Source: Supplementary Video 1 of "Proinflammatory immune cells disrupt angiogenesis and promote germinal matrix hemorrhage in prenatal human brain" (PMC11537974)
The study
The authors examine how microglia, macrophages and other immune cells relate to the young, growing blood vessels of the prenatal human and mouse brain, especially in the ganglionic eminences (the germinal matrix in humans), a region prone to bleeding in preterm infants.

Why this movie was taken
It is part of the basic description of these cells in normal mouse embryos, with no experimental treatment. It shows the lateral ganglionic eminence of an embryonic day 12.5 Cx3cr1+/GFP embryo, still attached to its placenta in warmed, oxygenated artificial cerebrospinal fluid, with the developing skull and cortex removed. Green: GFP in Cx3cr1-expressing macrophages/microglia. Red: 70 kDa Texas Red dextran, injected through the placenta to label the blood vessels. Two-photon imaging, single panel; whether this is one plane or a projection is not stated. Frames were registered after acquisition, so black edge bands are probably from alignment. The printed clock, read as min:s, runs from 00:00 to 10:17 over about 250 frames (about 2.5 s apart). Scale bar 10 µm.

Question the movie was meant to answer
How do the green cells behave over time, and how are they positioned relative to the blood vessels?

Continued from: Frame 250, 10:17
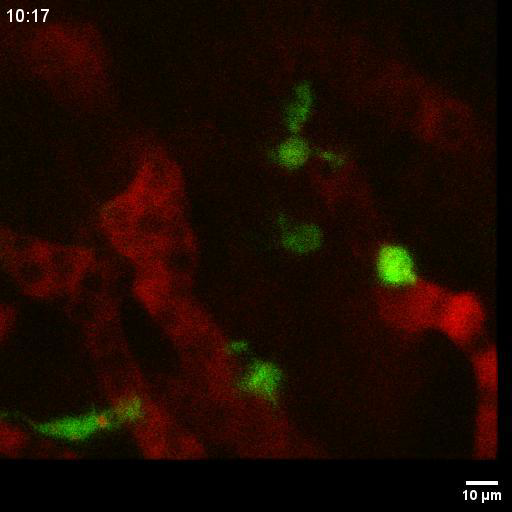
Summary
Yolk sac-derived Cx3cr1-GFP macrophages survey the vascularising ganglionic eminence with short-lived processes, while blood cells pass through dextran-filled vessels as dye-excluding gaps. Most probes turned over within tens of seconds, probably by actin remodelling. The ovoid cell approached and left its vessel repeatedly (02:36, 03:40, 05:12), with blood cells still passing, yet ended beside the wall. The elongated cell kept a tip at or over a neighbouring vessel from about 02:30; its body shifted toward that tip late (10:00–10:17).

Other cells relocated. The upper dim cell moved about 14 µm out of the lumen's outline by 04:00, then apparently crossed over or under the vessel to its far side (mainly 05:35–06:15) and later rounded up in the parenchyma. The parenchymal microglia advanced about 10 µm (07:09–07:58), then paused and sampled again. The outer cell on the lower vessel crept roughly 10 µm along the wall between 06:59 and 10:17. The lower dim cell moved back and forth along its vessel until it was lost from view at about 03:45.

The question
The movie answers partly. It clearly shows that the cells are highly dynamic, changing shape continually, with some relocating over 10–20 µm and others staying at one stretch of vessel. Several remain close to vessels; the elongated cell's tip (04:22, 06:59, 10:17) and the ovoid cell's position show this best. Others lie in the parenchyma, so association is not universal. Travel around and along the wall fits a perivascular position for the upper and outer cells. The lower dim cell's compartment is unresolved: its reversals argue against free flow, but it could crawl on either face of the wall. Without depth or an endothelial marker, contact and entry cannot be proven. Several vessels dim unevenly by the end, so some focal drift is likely, and a handful of cells cannot establish a general preference for vessels.

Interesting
1. *A dextran-positive spot inside the elongated cell.* Weak puncta are present from the start; from about 02:55 one dominant spot remains, and it is about twice as bright by the end. It stays away from the lumen and shifts tipward with the body. Accumulating or merging endocytic vesicles would explain this better than constant autofluorescence, though focus may contribute. Moderately sure it is intracellular, less of its source. Test: image before dextran to exclude autofluorescence, then co-label lysosomes in z-stacks.

2. *A cell that apparently crosses its vessel.* Its GFP centroid moves smoothly about 18 µm across the vessel between about 04:10 and 06:55, with similar total signal before and after. Embryonic microglia are thought to use vessels as migration routes (PMC8732885), and this could be such movement around a wall. Moderate confidence, since a second cell entering focus is possible. Test: fast z-stacks with labelled endothelium.

3. *The ovoid cell at the end of a well-filled vessel, beside a poorly filled stretch.* It could mark a vessel being joined, narrowed or pruned; macrophages assist sprout fusion in the embryonic hindbrain (PMC4678116). Low confidence, because the vessel may leave focus. Test: image an endothelial reporter in 3D for hours, with and without macrophage depletion.

